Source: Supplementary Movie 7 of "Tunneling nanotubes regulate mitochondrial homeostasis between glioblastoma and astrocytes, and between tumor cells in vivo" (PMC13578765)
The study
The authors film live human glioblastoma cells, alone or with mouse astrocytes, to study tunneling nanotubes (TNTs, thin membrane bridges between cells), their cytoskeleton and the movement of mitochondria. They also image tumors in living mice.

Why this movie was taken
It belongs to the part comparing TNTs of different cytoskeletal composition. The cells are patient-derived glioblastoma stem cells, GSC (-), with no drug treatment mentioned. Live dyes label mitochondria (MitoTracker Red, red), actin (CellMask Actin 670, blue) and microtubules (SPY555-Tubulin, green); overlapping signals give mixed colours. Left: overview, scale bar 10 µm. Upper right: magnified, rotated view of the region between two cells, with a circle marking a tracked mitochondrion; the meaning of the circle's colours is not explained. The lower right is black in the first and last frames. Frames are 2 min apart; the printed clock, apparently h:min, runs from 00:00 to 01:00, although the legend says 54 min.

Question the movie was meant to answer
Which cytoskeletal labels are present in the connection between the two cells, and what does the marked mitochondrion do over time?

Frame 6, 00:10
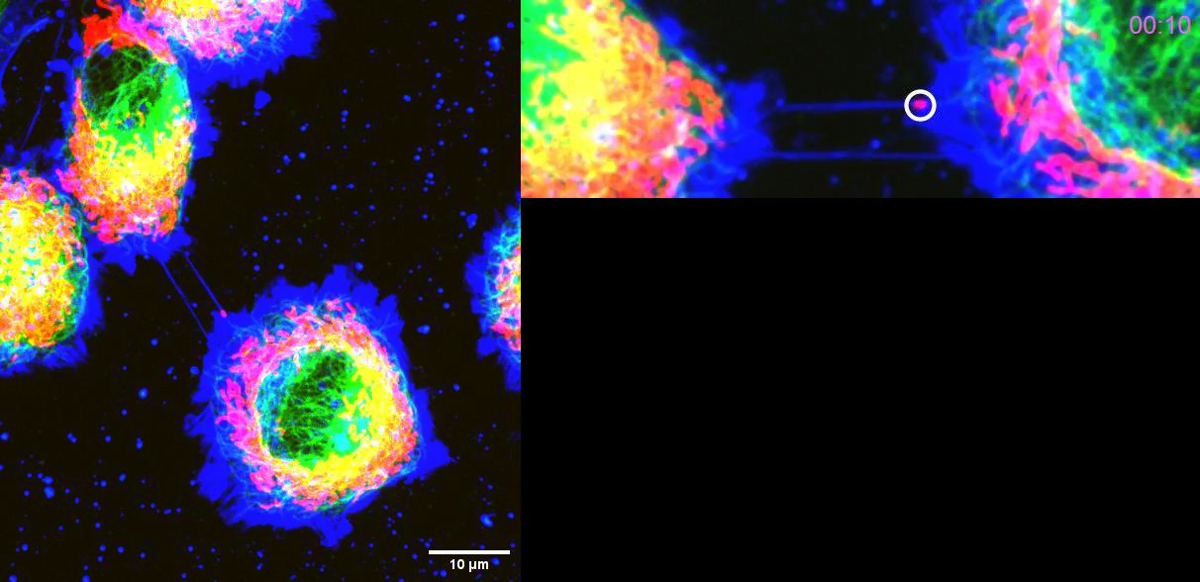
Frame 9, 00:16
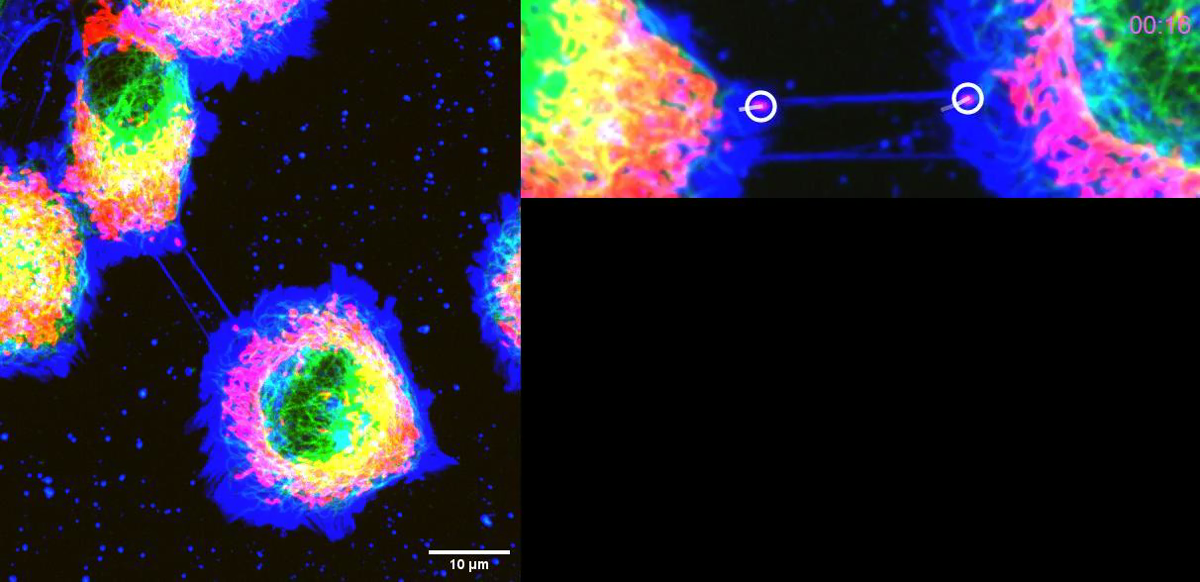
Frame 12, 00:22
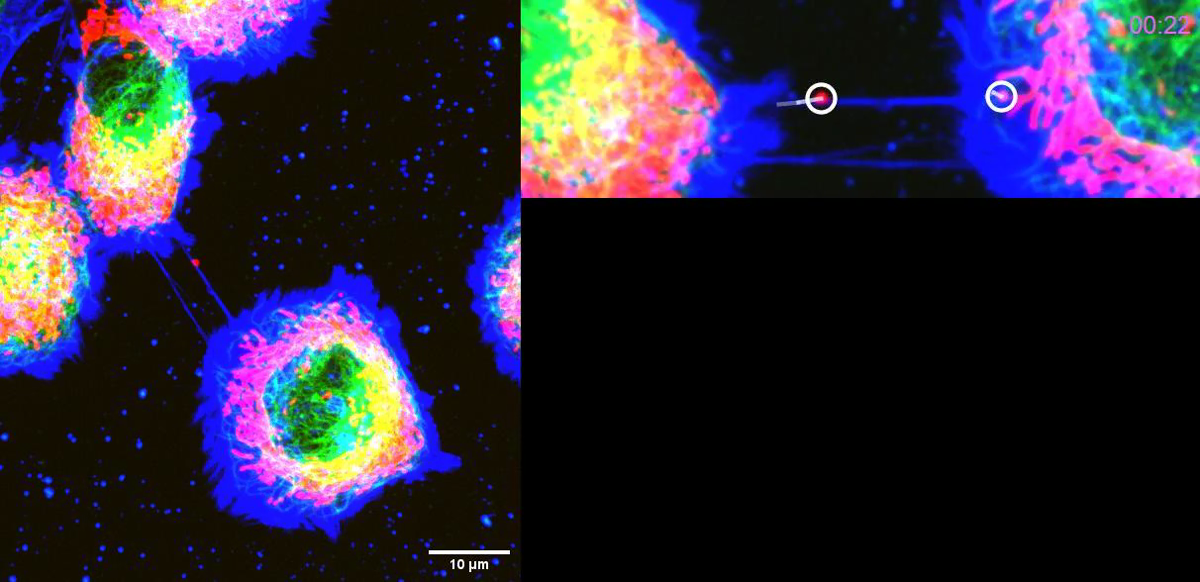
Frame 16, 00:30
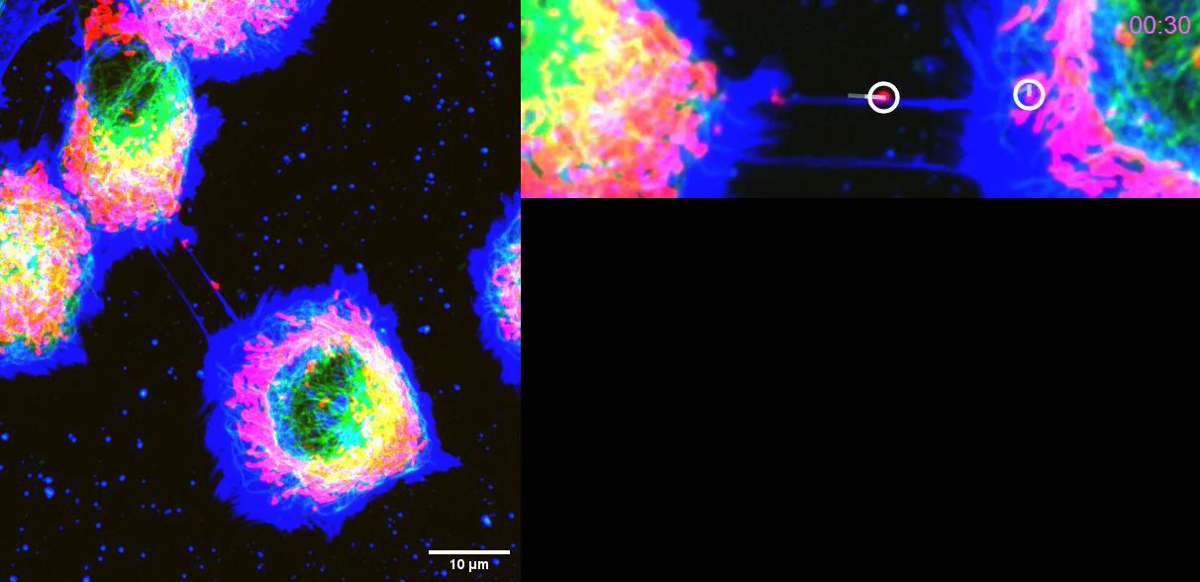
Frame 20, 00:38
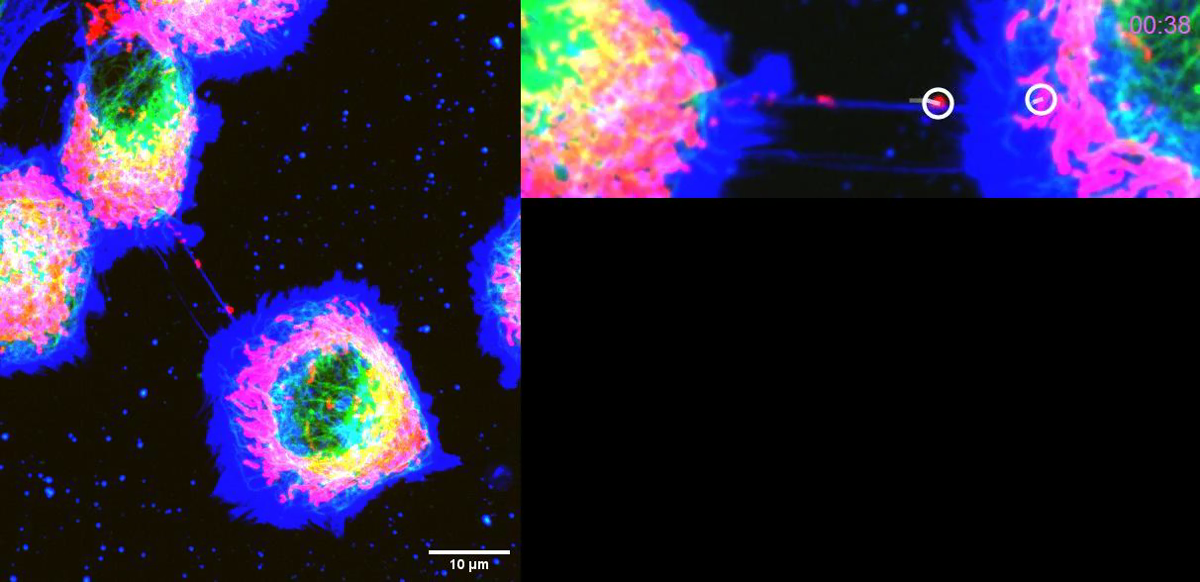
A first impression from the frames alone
The receiver may reel in the loaded bridge: cargo, a mitochondrion-free swelling and a step in actin signal all move toward it. Seen: the second and third mitochondria keep a spacing of about 6-7 µm while advancing at 6-9 nm/s. A swelling without MitoTracker signal moves the same way ahead of them. From about 00:18, CellMask Actin is stronger ahead of the second mitochondrion than behind it, and that step travels with the mitochondrion. The first mitochondrion continues inward through the receiver's margin, while the receiver's edge barely moves from 00:30 to 00:38. Established: actin in cell margins commonly flows rearward at speeds of this order, and it can drag attached structures. Inference: the receiver's rearward flow may pull in bridge actin and membrane with their cargo while the donor pays out a thinner segment. Mitochondria would then be carried along rather than walking on motors. The swelling and second mitochondrion differ slightly in speed, so the carrier must be stretchable or leaky.

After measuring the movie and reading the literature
A bright-dim bridge boundary follows one moving mitochondrion
In one thin bridge between two tumour cells, one mitochondrion moved along with a boundary between a brighter stretch ahead and a dimmer stretch behind, while the visible texture in the receiving cell's margin moved inward too slowly to explain this by simple reeling-in; what drives the movement is untested.

This is one bridge in one recording. The tests that would settle the cause, such as bleached marks on bridge actin and membrane or stopping flow in the receiver, cannot be run on these files.

Two glioblastoma stem cells are joined by a thin bridge. Several mitochondria cross it. The first reader saw more than mitochondria travelling, and proposed that the receiver's rearward-flowing margin reels the bridge in.

The movement is there. After correcting inset jitter with a substrate bead, the second mitochondrion moves at 8-9 nm/s and slows to 1-2 nm/s near the receiver. A bulge without mitochondrial signal moves ahead of it at 6.7 nm/s. The bridge is 1.6-1.8 times brighter ahead than behind, of which perhaps 1.1-1.2 is a gradient already present. At fixed positions from 8 to 12 um the signal falls by 30-44% as the mitochondrion passes, but only by about 9% nearer the receiver.

Several results speak against a simple reading. Only 1 of 3 mitochondria has a clear step: the third has none and the first cannot be judged. In Movie 10, the same recording shown differently, the brightness edge lies 1-2 um ahead of the mitochondrion at first and meets it only at frame 15; focus may contribute. The neighbouring bridge also dims, with no mitochondrion seen in it, though it was poorly traced. Spacing between second and third mitochondria is loose (6.1-7.4 um), and their steps hardly correlate once shared slowing is removed.

The proposed engine fits poorly. Margin texture creeps inward at 0.8-1.7 nm/s in 15 of 18 green-channel fits, several times slower than the cargo. Passively pulled material should not outrun what pulls it. The first mitochondrion also crosses the margin faster than the texture. Late in the film the second moves at about the margin's own pace, so flow may act there. Saturated blue and 2 min sampling could hide a faster layer.

I favour retraction of one strand within the bridge (35%, untested), over a motor-driven mitochondrion sweeping material ahead (27%) and a focus or display effect (16%). The nearest paper opened, on nanotubes pulled from axons, describes retracting actin fronts, drifting build-ups and later regrowth. What is left as new is a natural two-cell bridge with a mitochondrion near the step.

The source paper reports transfer, speeds and mitochondria-filled gondolas; I found neither the step nor the empty bulge in the passages read. No figure could be viewed. Of two independent movies, one cannot test it and one shows no step by eye.

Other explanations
(1) Motor-driven cargo sweeping or bunching bridge material ahead, 27%. For: blue rises ahead of M2 before it passes; M1-M2 spacing shrinks; M3 advances without a step. Against: the swelling moves about 3 um or more ahead of M2 at similar speed; pile-up right at M2 is hidden by the circle. 
(2) Focus/projection, dye loading or display scaling makes the step, 16%. For: blue rises throughout and saturates; in Movie 10 M2 itself is dim until fr 15 near the donor and the edge does not follow it in fr 12-14, suggesting a tilted bridge (inference). Against: in Movie 7 M2 is bright all along and blue falls at fixed places as M2 passes from 8 to 12 um. 
(3) Receiver's rearward flow reels in the bridge, 12%. For: direction; late M2 (1.2-2.3 nm/s) matches margin texture. Against: texture is about 5 times slower than M2 in the bridge; M1 crosses the margin at 5-6 nm/s (fr 6-13), also faster than texture; M3 stops and slightly reverses while M2 advances (fr 27-29). A faster actin layer aliased at 2 min or hidden in saturated blue is not excluded. 
(4) Push or bulk flow from the donor, 10%. For: M2 and M3 slow together. Against: the trailing stretch is dimmer, not swollen.

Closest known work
Nearest opened: PMC13578904 (passages). Actin in nanotubes pulled from axons retracts as a front with local bright build-ups drifting to the base, fastest near the tip, about zero at the base, then regrows; myosin II-independent. Same: moving step, moving bulge, slowing toward the base, refill. Left as new: a natural two-cell bridge and a mitochondrion near the step, seen once. 
PMC13578765 (source, opened in part): mitochondria-filled gondolas, bundled thin tubes; no moving step in passages read. 
Not opened, title/abstract opening only: PMC6334941 (theory of solid bodies in membrane tethers); PMC2518865 (virus particles carried along filopodia); PMC6341166 (TNT cryo-EM); PMC11011538 (cytoskeleton and mitochondria in B-lymphoma nanotubes).

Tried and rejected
Inset tracking without bead correction (jitter). Step fit in Movie 10: edge 1-2 um ahead of M2 in fr 12-14, on it in fr 15, failed from fr 16. First automatic M2 track locked on a static bead, then M3; discarded. Second bridge as flow control: ridge search hit its bounds, only a stationary bead seen, and its signal fell over the film, so not a valid control; this also shows bridge signal can fall without a passing mitochondrion. Blue texture flow elsewhere in the bridge: no clear speed, though the test finds the swelling and the mitochondria. M2-M3 step correlation as proof of a shared carrier: 0.33 after detrending.

